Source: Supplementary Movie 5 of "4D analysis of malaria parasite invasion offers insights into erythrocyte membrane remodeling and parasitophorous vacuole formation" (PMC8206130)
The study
The authors use lattice light-sheet microscopy to film live Plasmodium falciparum (3D7) merozoites, the small parasite stage released from infected cells, meeting human erythrocytes in three dimensions over time.

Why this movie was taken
It covers two treatments, R1 peptide (100 µg/mL), which blocks formation of the tight junction between parasite and host cell, and cytochalasin D (1 µg/mL), which disrupts actin polymerization needed by the parasite's motor. Cyan is the parasite (Mitotracker Deep Red), magenta the erythrocyte membrane (Di-4-ANEPPDHQ), and yellow calcium (Fluo-4 AM, loaded into the erythrocytes). The file opens with a title and colour key, and contains rendered 3D views with on-screen text. How the two treatments are arranged is not known from the text. Calcium imaging was at about one volume every 2.8 s. The last frame carries a 3 µm scale bar and a clock, which may restart between clips.

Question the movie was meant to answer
With each inhibitor present, what do the merozoites do at the erythrocyte, and do the erythrocyte's shape and calcium signal change?

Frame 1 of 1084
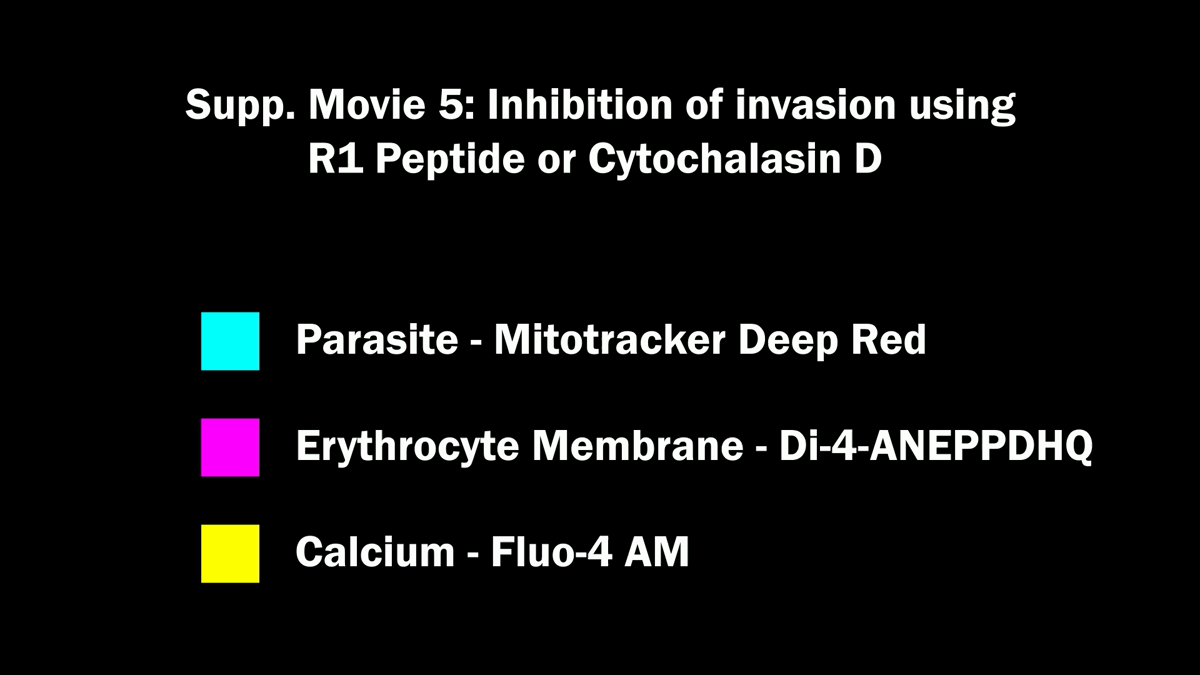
A Plasmodium falciparum merozoite, about 1–2 µm long, has to enter an erythrocyte that has no endocytic machinery, so the parasite supplies most of the force and tools for entry. In earlier work, merozoites attach, deform the host membrane and turn their apical end toward it. RH5 then binds basigin, around when calcium is often seen at the contact. Secreted RON proteins enter the host membrane, and RON2 binds AMA1 on the parasite to form the tight junction. The actin–myosin A motor drives the merozoite through this ring as a vacuole forms around it, and the erythrocyte often crenates, then recovers.

The two inhibitors cut this sequence at different points. R1 peptide occupies AMA1 and blocks RON2 binding, while the motor should still work. Cytochalasin D blocks actin filament growth, starving the motor while the junction can still form. Comparing them asks which host responses need the junction, and which need parasite force. Mitotracker follows the merozoite, Di-4-ANEPPDHQ the erythrocyte's shape, and Fluo-4 calcium, mainly in the erythrocyte cytosol where it was loaded.

No cells are visible yet: this frame holds only the title and marker key, so attachment, host shape and baseline calcium remain unknown.

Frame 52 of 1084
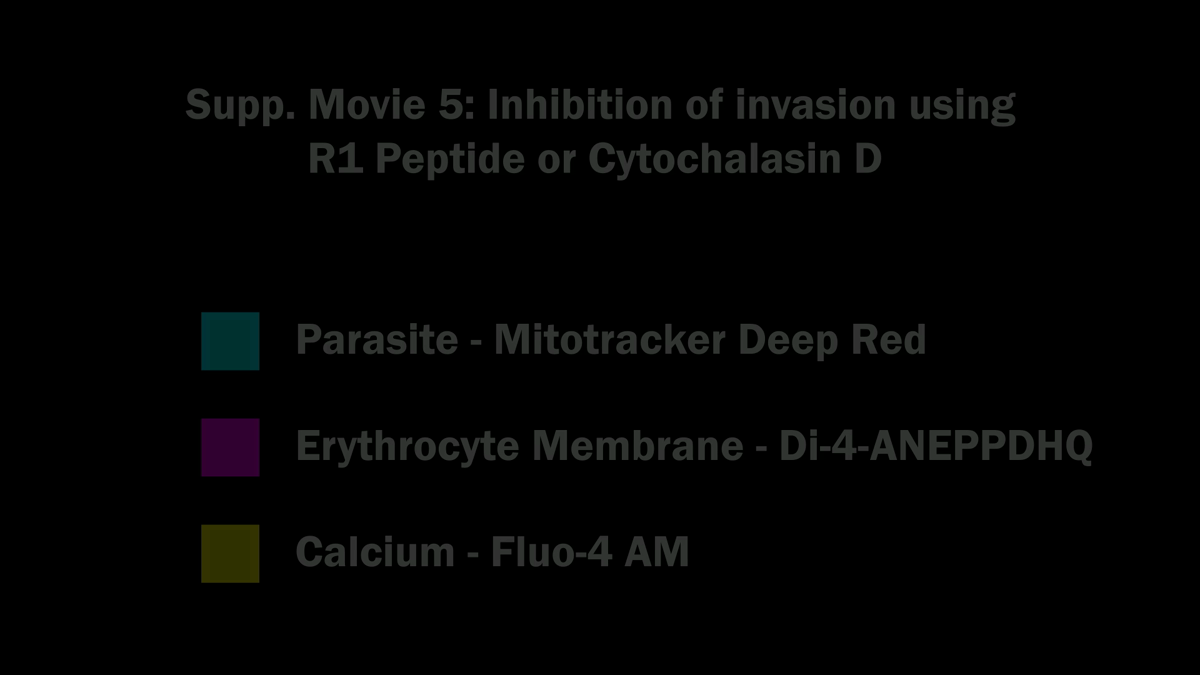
No merozoite or erythrocyte has appeared yet, so the system itself has not changed: only the title and marker key are fading out, and that dimming says nothing about Mitotracker, Di-4-ANEPPDHQ or Fluo-4 in cells. Attachment, host shape and resting calcium under either inhibitor are all still unknown.

When cells appear, the first thing to establish is the erythrocyte's state before or at first contact. A resting erythrocyte keeps cytosolic calcium very low, because its plasma membrane calcium pump exports the ion and it has no internal stores comparable to an endoplasmic reticulum. A sustained Fluo-4 rise across the cell would therefore most likely mean calcium entering from outside, whereas a signal confined to the contact could also come from the parasite or its secreted material.

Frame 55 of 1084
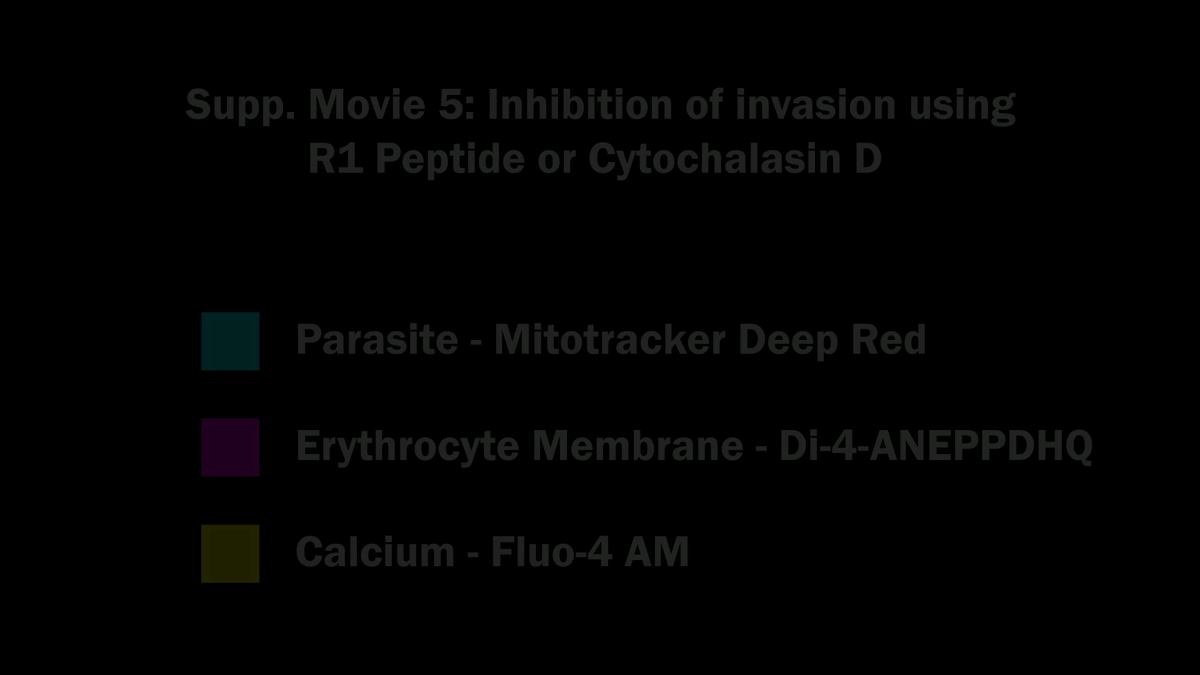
No merozoite or erythrocyte is in view yet, and the biology has not moved on: the title and marker key have only faded further, so host shape, attachment and calcium under either inhibitor remain unobserved.

Once cells appear, failed entry alone will not tell the two treatments apart, because both should leave the merozoite outside. The more informative signs are how the parasite is held and what the host membrane does. With R1, a merozoite that cannot engage RON2 through AMA1 would probably stay loosely attached and might detach, although its working motor could still pull on and dent the erythrocyte. With cytochalasin D, in earlier work, merozoites stay fixed at the surface by a junction they cannot travel through, and rhoptry material can still be released into the host. Host deformation under cytochalasin D would therefore point to adhesion or secreted material rather than motor force.

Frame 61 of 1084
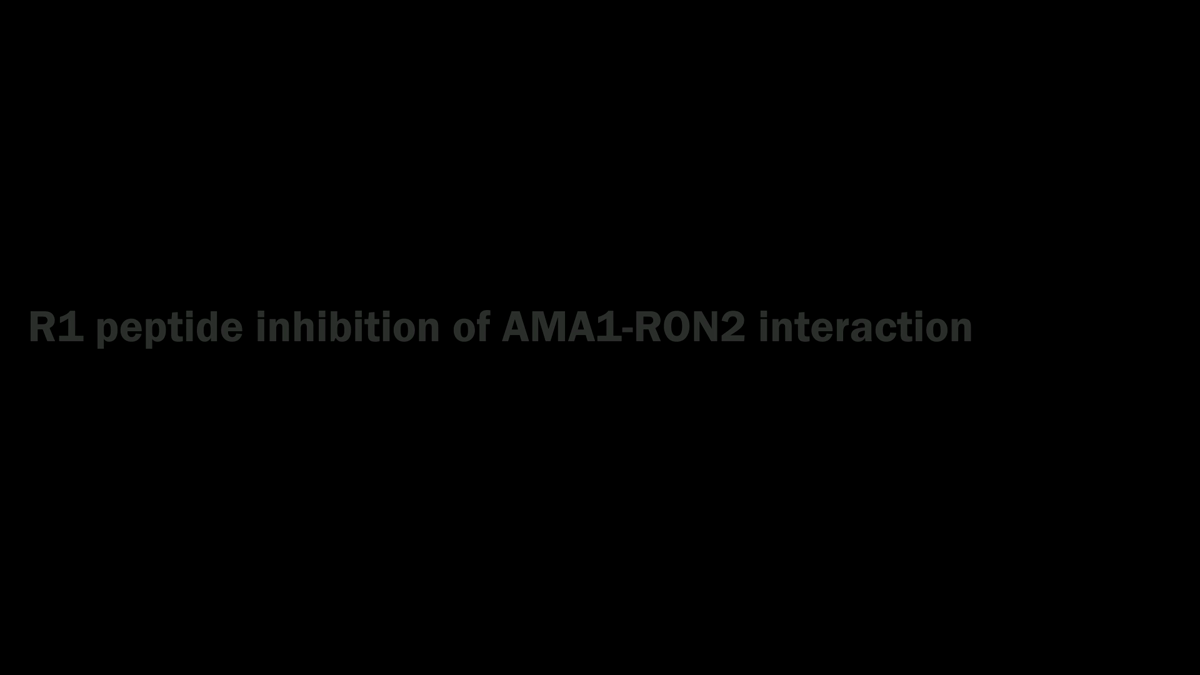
The R1 peptide condition comes first: the new caption names inhibition of the AMA1–RON2 interaction, so the merozoites shown next should be unable to complete the tight junction. No parasite or erythrocyte is visible yet, and nothing can be said about attachment, host shape or calcium.

R1 acts late in the sequence. In earlier work it sits in the hydrophobic groove of AMA1 where a loop of RON2 would dock, leaving the steps before the junction, including RH5 binding to basigin, largely intact. Merozoites treated this way can probably still secrete RON proteins into the host membrane, but their AMA1 cannot grip them. If Fluo-4 rises or the erythrocyte crenates in the coming clip, that response would therefore not require a completed AMA1–RON2 junction; if neither happens, a single cell would not prove the junction is needed, since many contacts fail earlier.

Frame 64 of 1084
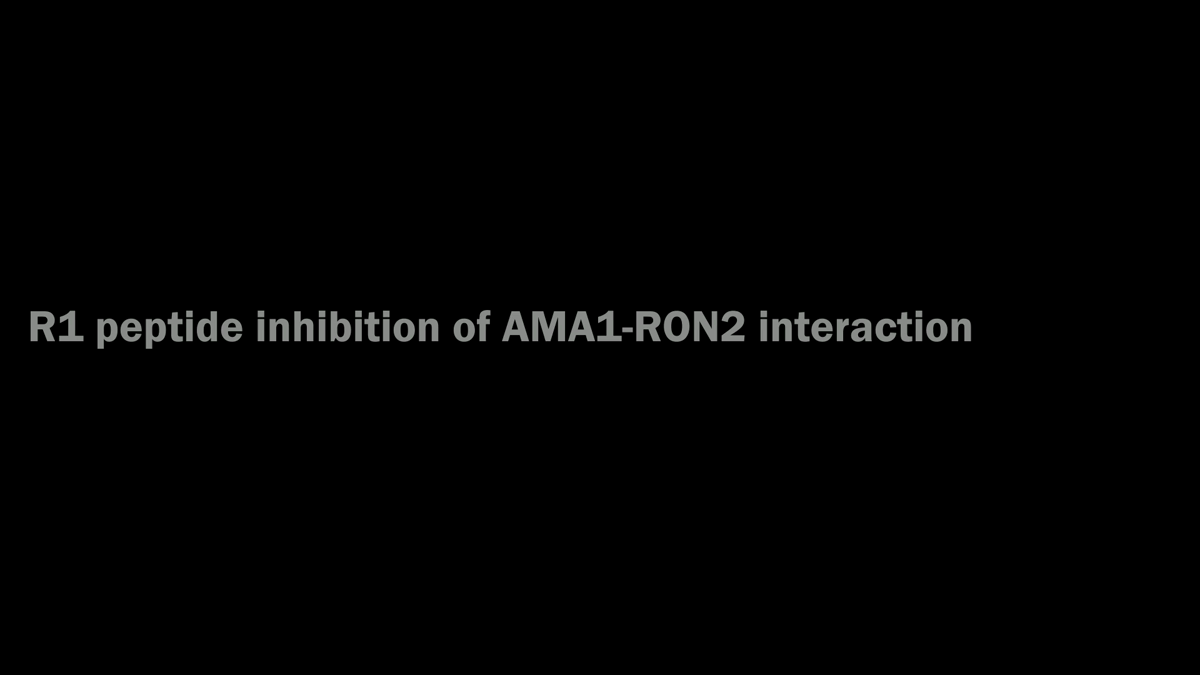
No merozoite or erythrocyte has appeared yet; only the caption for the R1 peptide condition has become clearer, so attachment, host shape and Fluo-4 under junction block are still unobserved.

One feature of the host matters for reading the coming clip. The erythrocyte's shape is set by a spectrin–actin network under its membrane and by the balance of lipid between the two leaflets, so it can crenate without any parasite inside it. In other work, raised calcium drives this by opening potassium channels, which lets the cell lose water, and by activating lipid scrambling; material inserted into the outer leaflet can do the same. If an R1-treated merozoite stays outside while its erythrocyte becomes spiky, the order of the Fluo-4 rise and the shape change would help separate these routes, though volumes about 2.8 s apart may miss a short gap.

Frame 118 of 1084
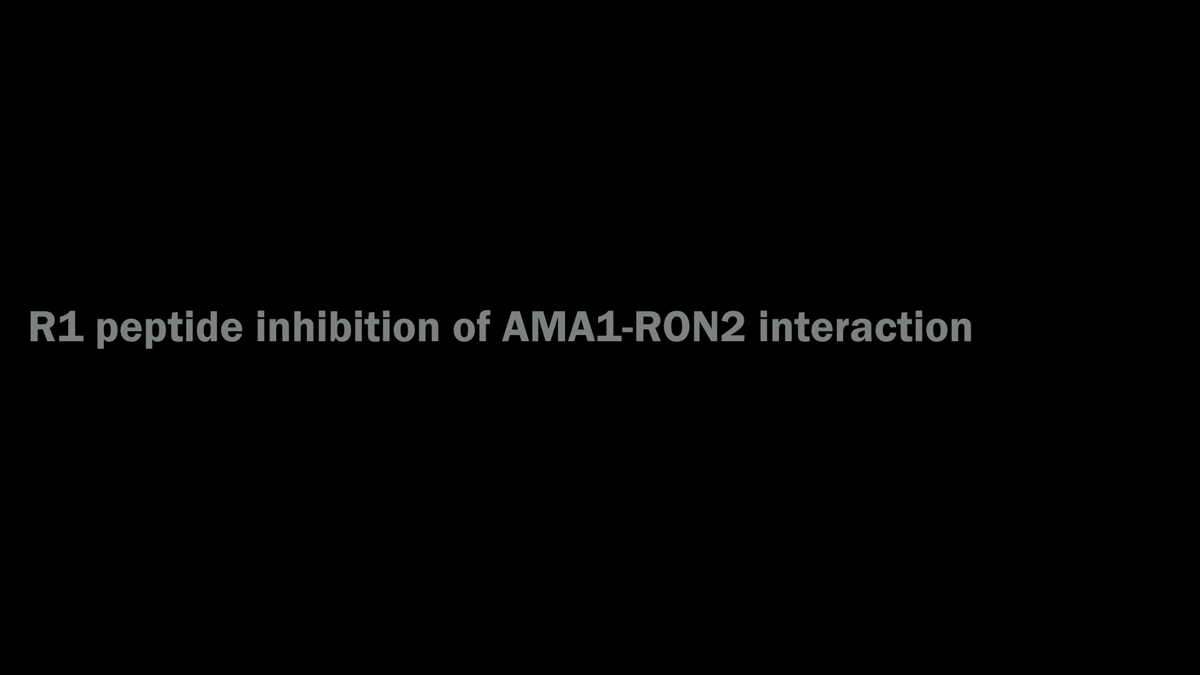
No merozoite or erythrocyte has come into view; the R1 caption reached full strength and is now fading, so the junction-blocked cells should appear next, and their attachment, shape and Fluo-4 signal remain unobserved.

One limit on the coming clip is the merozoite's own clock. In earlier work, released P. falciparum merozoites lose the ability to invade within minutes, and successful entry usually takes well under a minute once the junction forms. A parasite that stays on the erythrocyte surface far longer than that, without moving inward, would fit a blocked junction, while an early departure could equally be an ordinary failed contact. R1 also suits this parasite in particular: it binds AMA1 of 3D7 well but that of several other strains poorly, so strong inhibition is expected here, although a few merozoites might still escape it.

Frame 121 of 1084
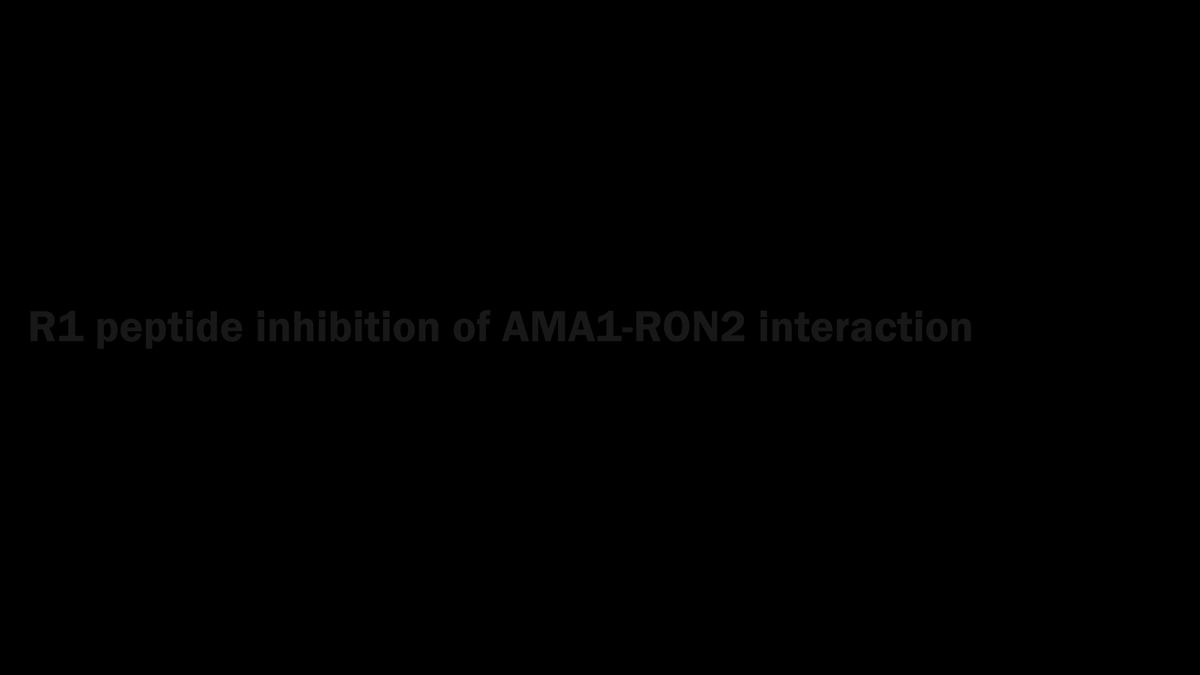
No merozoite or erythrocyte is visible yet, even with the frame brightened; the R1 caption has almost gone, so the biology under junction block is still unobserved.

One distinction will matter once the cells appear. An erythrocyte can partly wrap a merozoite through adhesion alone, because its membrane bends easily and binding energy can pay for the curvature. A Mitotracker-labelled parasite sitting in a dent of Di-4-ANEPPDHQ-labelled membrane would therefore not show entry under R1. Entry would need the parasite to pass inside the erythrocyte's outline, with the host membrane closing behind it, which may be hard to judge from a single view of a merozoite only 1–2 µm long.

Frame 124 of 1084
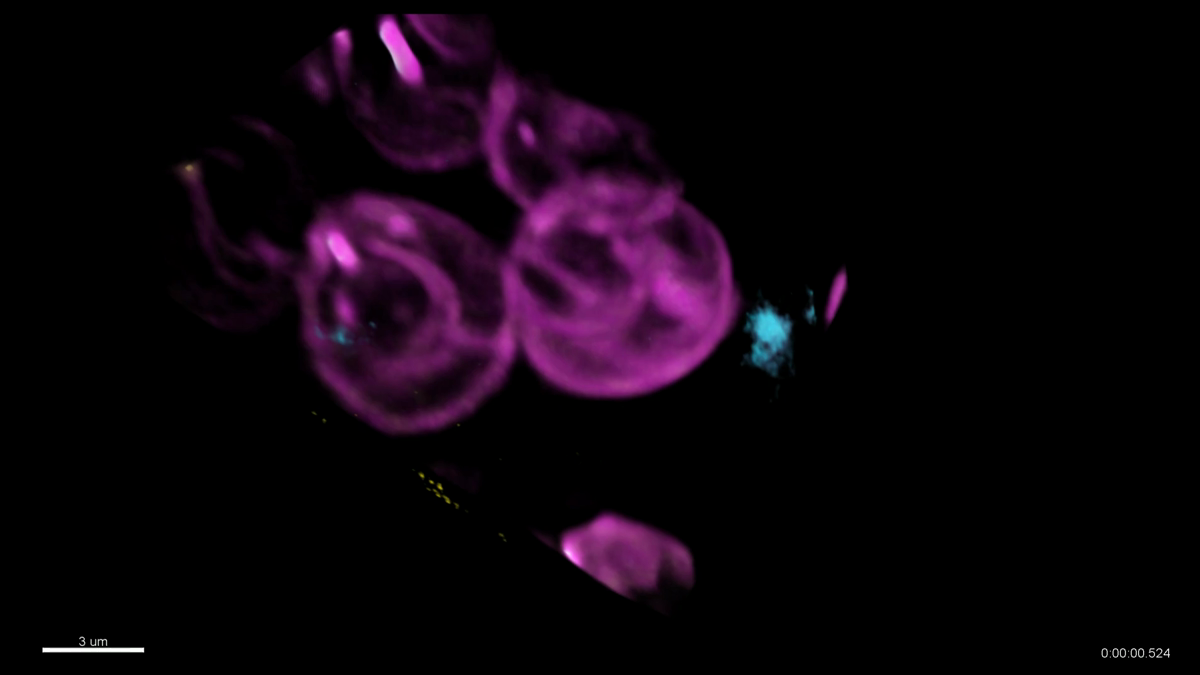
Under R1, a merozoite sits outside an erythrocyte at the edge of a cluster, at or very near its membrane. Its Mitotracker signal, roughly 1.5–2 µm across, lies just beyond the Di-4-ANEPPDHQ outline with a narrow gap. That gap does not rule out contact, because Mitotracker need not fill the parasite's apical end. The facing membrane comes to a slight point rather than a dent, so there is no sign of wrapping or entry; whether the parasite is pulling on it is unclear.

The neighbouring erythrocytes have smooth, rounded outlines without spikes. Their inner curved bands are probably the folds and rims of biconcave cells seen through the volume. Fluo-4 shows no cell-wide signal, only sparse specks mostly away from this contact, which fits low resting calcium. A fainter Mitotracker patch overlaps another erythrocyte, but could lie above, below or inside it. Only about half a second has passed, and nothing has visibly moved, so this serves as the starting state.

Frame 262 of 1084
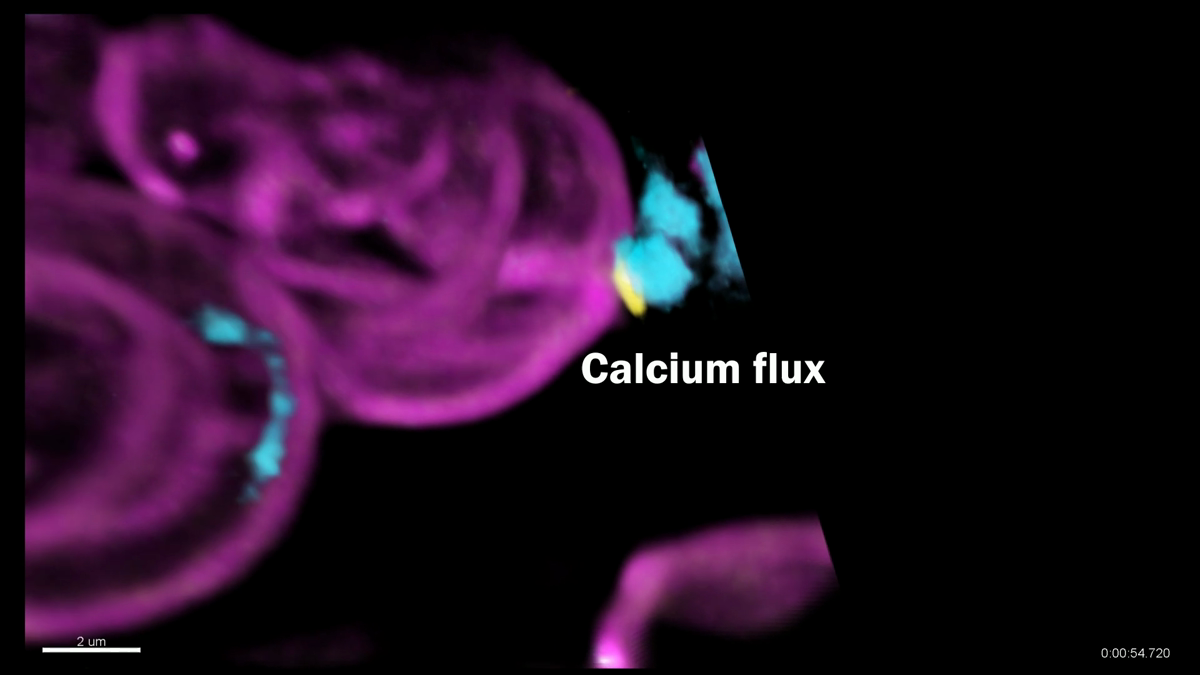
Under R1, a merozoite meets the erythrocyte and calcium rises right at the contact, so this early signal probably does not need a completed AMA1–RON2 junction. The parasite involved seems to be a newcomer: a Mitotracker body overlies the cell at about 41 s, lies at its rim by 50 s, and by 54.7 s has a Fluo-4 crescent about 1 µm long between it and the membrane. The merozoite I described as the likely partner kept its gap until then, so it was probably a bystander.

The signal appeared within about 4 s and stays local. That fits RH5–basigin engagement or a brief leak at the apical contact, with calcium entering the host or lying in a small space beside the parasite; discharge from the merozoite is also possible.

The parasite remains outside. The host's folds have shifted and its rim is slightly angular at the contact, suggesting early deformation, although the changing view may contribute; no spikes are evident. Other Mitotracker signals come and go, consistent with merozoites drifting through.

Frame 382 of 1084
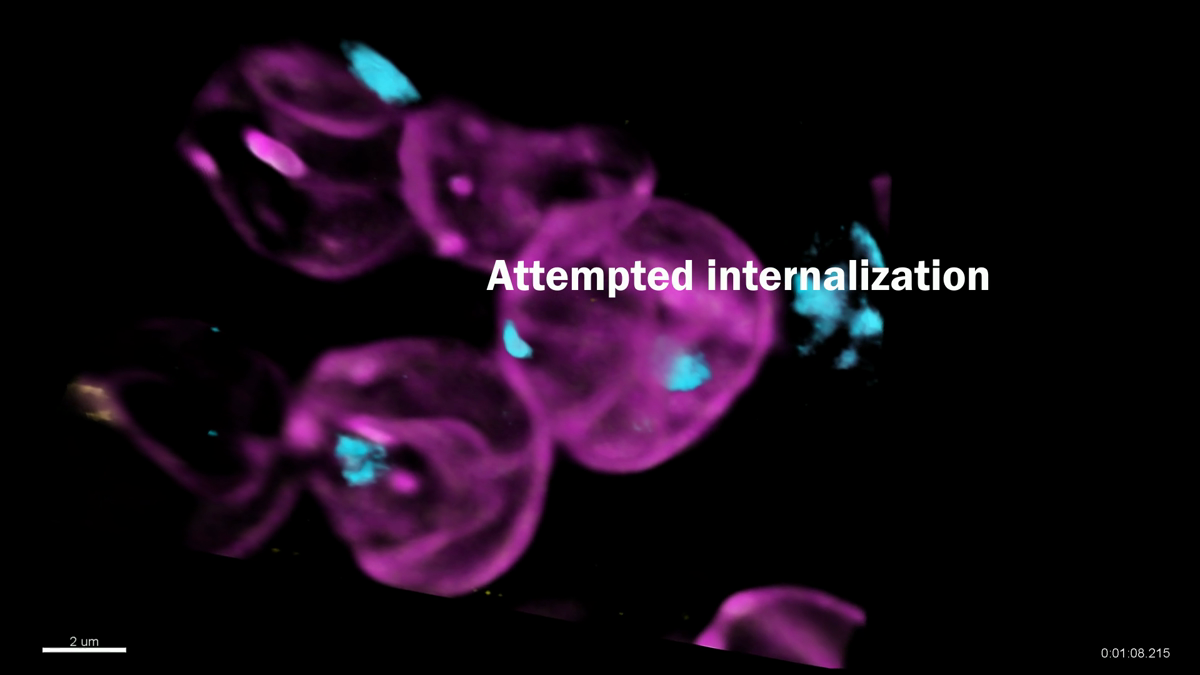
Under R1, the merozoite moves from touching the erythrocyte to pressing into it, so host deformation can probably begin without a normal AMA1–RON2 junction. While the clock holds at 54.7 s, the turning view reveals a small peak of host membrane drawn out at the contact, supporting the early deformation I suspected. The peak remains at 57.7 s, but the Fluo-4 crescent has gone, making it a brief local pulse with no cell-wide rise.

By 61.1 s the merozoite sits in a notch at the rim, and by 64.6–68.2 s its Mitotracker signal lies within the host outline, partly dimmed. The still-working motor may be pulling through other adhesins, or adhesion may be wrapping the membrane. The authors' caption calls this attempted internalization; this view cannot distinguish a deep pocket from a parasite lying over or under the cell, or show closure behind it.

A second merozoite, on the outer edge of an erythrocyte farther along the cluster, shows its own Fluo-4 crescent from about 64 to 66 s. A third overlies the erythrocyte adjoining the host, with no such signal at its contact. No spikes appear on the host.

